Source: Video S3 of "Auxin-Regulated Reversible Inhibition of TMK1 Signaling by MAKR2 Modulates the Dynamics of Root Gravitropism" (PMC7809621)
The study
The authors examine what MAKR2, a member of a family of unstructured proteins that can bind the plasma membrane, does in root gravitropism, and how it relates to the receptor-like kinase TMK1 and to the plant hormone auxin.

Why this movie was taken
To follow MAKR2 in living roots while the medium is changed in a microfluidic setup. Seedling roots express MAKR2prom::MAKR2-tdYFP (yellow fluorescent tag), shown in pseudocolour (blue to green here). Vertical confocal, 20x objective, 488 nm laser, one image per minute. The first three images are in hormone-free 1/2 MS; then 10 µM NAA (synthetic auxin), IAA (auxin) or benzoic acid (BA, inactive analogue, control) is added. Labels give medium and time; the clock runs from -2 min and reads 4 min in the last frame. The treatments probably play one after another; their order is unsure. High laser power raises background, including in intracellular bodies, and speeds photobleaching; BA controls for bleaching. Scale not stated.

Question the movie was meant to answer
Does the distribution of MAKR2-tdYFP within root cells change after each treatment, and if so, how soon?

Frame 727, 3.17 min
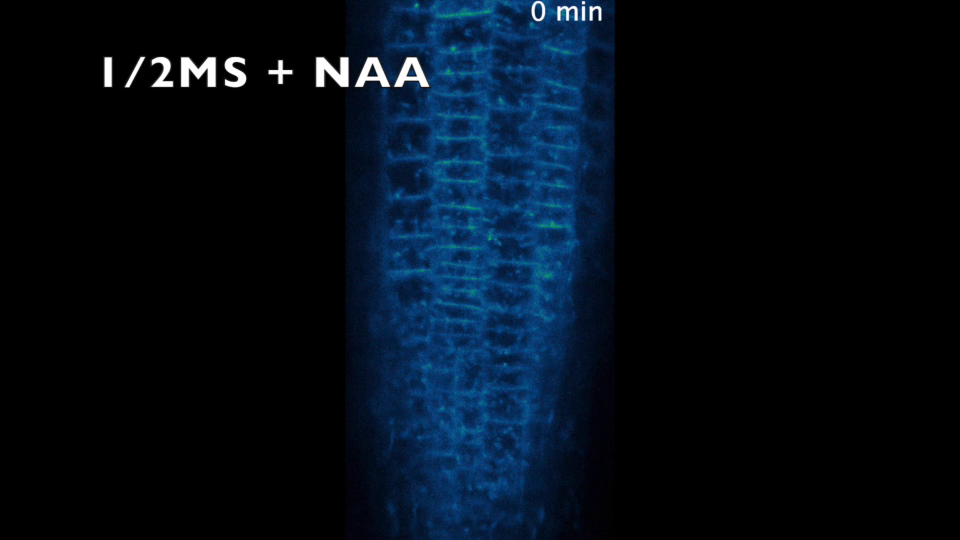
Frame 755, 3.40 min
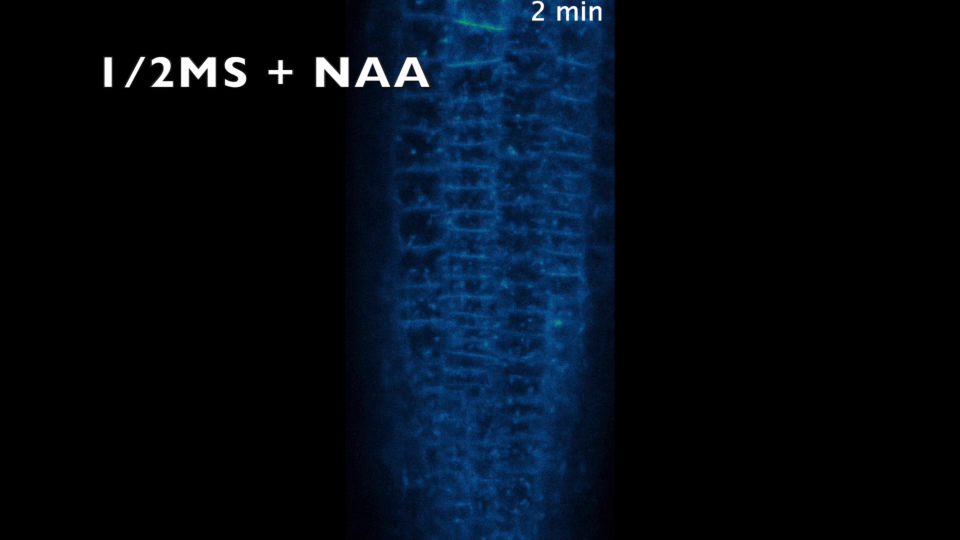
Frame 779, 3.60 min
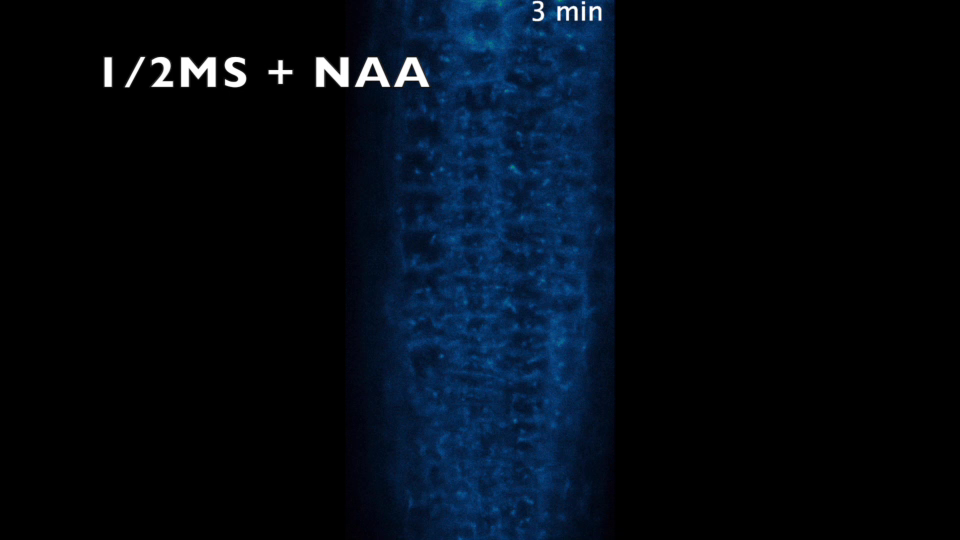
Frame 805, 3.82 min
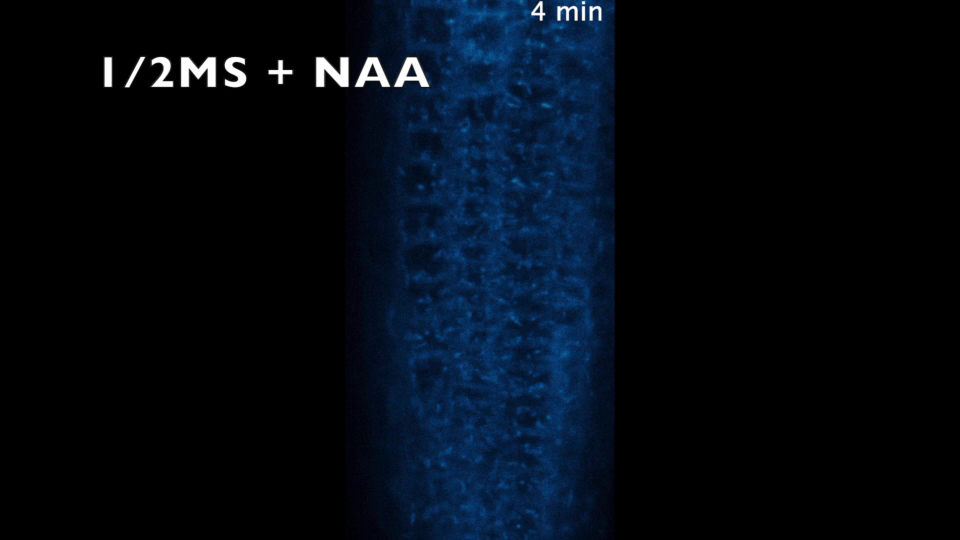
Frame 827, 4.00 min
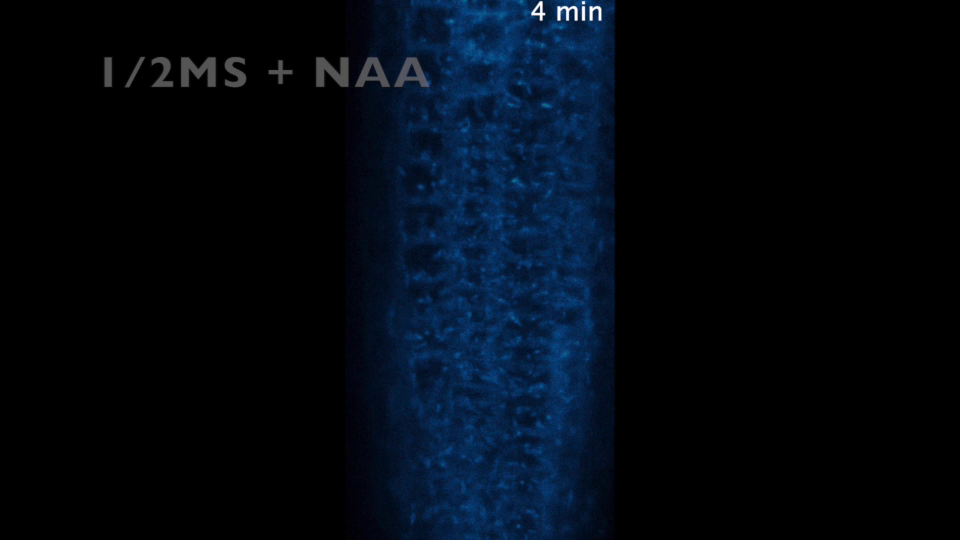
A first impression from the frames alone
Freshly arrived cell acts as an internal bleaching control and keeps a dark, rounded centre. Frames: a newly entered end wall stays much brighter than older walls at 0-2 min, then turns into a faint broad band at 3 min. An adjacent cell then shows haze around a rounded dark gap. Inference: tissue with little laser history loses its wall in the same step, so bleaching is a poor explanation. If the gap is the nucleus, the released pool is cytosolic and not nuclear. The gap was partly there before and could be a vacuole, and these cells may simply express more MAKR2.

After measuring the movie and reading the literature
New root cells lose MAKR2 walls; nucleus stays dark
In one auxin-treated root, two end walls that had just come into view lost most of their MAKR2 signal within one minute while the nearby cell interior barely dimmed, which fits release from the membrane better than bleaching; whether these cells had really escaped the laser is unknown, and their dark round centre, probably the nucleus, was there beforehand in the one new cell that could be checked.

Auxin is reported to drive MAKR2 from the plasma membrane into the cytosol. Bleaching could imitate that, and the first reader proposed that cells pushed into view by growth, with little laser history, rule it out.

What cannot be shown comes first. Nothing proves these cells were unexposed. Wall 1 would have lain only about 12 px beyond the display one image earlier, and frames appear rotated and cropped. A bleaching front should cross all files at one row; in the NAA root the pattern is mixed and strongest in one file. Higher expression is as good a reading. There is no nuclear marker.

What is seen: in one NAA root, two end walls enter from the top, the shootward side. At 2 min their contrast is 44 and 59, against 15-30 in nine older walls of that file. By 3 min both have fallen to 18, keeping 0.40 and 0.30; the older nine keep a median 0.45, though over two files 17 older walls keep 0.63. Beside the new walls the cytosol stays at 46 to 45 and 66 to 65, and whole-cell light keeps 0.87-0.88, like old strips. No wall of 28 in benzoic acid kept less than 0.68 in a step. Spots stay sharp, so focus loss is unlikely.

Measurements against: without auxin, NAA-root walls kept only 0.67 (minimum 0.46) in the first step, and contrast over flank fell from 0.76 to 0.53 before NAA. Still, contrast over flank in the nine never kept less than 0.63 in a pre-NAA step, against 0.41 and 0.31 in the new walls. Cytosol does not brighten; release is inferred from its failure to dim.

In the IAA root two of two late-entering walls fall from 42 to 19 and 63 to 20 with steady flanks, but they entered from within 1-5 px of the display edge and their cells lost slightly more light than others.

The round dark centre is visible before wall loss in the one new cell that could be checked, and stays at 0.52-0.56 of its surroundings. The paper's sharper images show the same centres in untreated cells, in a cytosolic mutant and after NAA. It is probably the nucleus.

The source paper reports the switch, its speed and the BA control. What is left is a small re-analysis; the related BKI1 behaves alike.

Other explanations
1. Bleaching alone, about 5%. For: NAA strips lose 10-17% per image; without auxin, walls kept only a median 0.67 (minimum 0.46) in the first step, and contrast/flank fell from 0.76 to 0.53 before NAA. Against: contrast/flank in same-file walls never kept less than 0.63 in a pre-NAA step, against 0.41 and 0.31 in the new walls; flanks 6 px away hardly dim; bleaching should be gradual.

2. Walls leaving the focal plane at 3 min, about 10% as main cause. For: the root drifts, wall 2 is oblique, and slightly extra light is lost in the two IAA new cells. Against: horizontal gradient/mean unchanged (0.056 at 2 and 3 min) and spot contrast 0.54 to 0.53 while the wall-made vertical gradient falls 0.073 to 0.062; integrated wall signal also falls, 232 to 102 and 309 to 121.

3. The gap is a vacuole, about 15%. For: no marker; outer cells have large vacuoles. Against: single, central, round, with a small brighter spot inside at 3 min; same look in the paper's sharper images.

4. New walls brighter from higher expression, not less exposure: about 50%, undecided. This removes the 'internal control' argument but not the wall-versus-cytosol one.

5. A large share of released MAKR2 enters the nucleus: under 5% for cell A (ratio 0.52-0.56). Blur at 20x would hide a small share.

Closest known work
Nearest: PMC7809621 (opened, checks, figures above): same protein, same movie, same membrane-to-cytosol conclusion with a BA control; dark centres pictured. Left as new: only the choice of newly entered cells (2 walls in NAA) and the measured constancy of the gap (1 cell), neither of which changes the conclusion.
PMC11558545 (opened): says the related BKI1 moves from plasma membrane to cytosol on brassinosteroid signalling; same kind of switch, other protein and hormone.
PMC11427834 (opened): review listing MAKR2 as a negative regulator of TMK1; in the passages read, no further data on MAKR2 localization.
PMC10264606 (abstract only): auxin slows root elongation within 2 min; compare the slide of this root, 24, 19, 13 px/min.
PMC7410848 (abstract only): auxin-induced TMK1 clustering; not MAKR2 release.

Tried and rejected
Bleaching front across files as proof of non-exposure: mixed in NAA; in IAA all five columns step 1.2-1.4 at row -18, but single cell boundaries also contribute. IAA new cells as a cleaner control: entered too close to the display edge, and light fell slightly more than elsewhere; the 'old L' box in a check is spoiled by the text label and not used. Focus loss: spot sharpness unchanged. Tilt or broadening: fitted and integrated, signal still falls. Gap filling: none in cell A; one old cell of eight does rise. IAA new-cell gap is shallow (0.72-0.78 of cell median from smoothed minima) and was measured only after wall loss. Absolute rise in cytosol: not seen. Random positions give contrasts of 3-8 (median; 90% points 9.5 and 8.7 at 3 and 4 min), so late old-wall values of 5-15 are near noise.

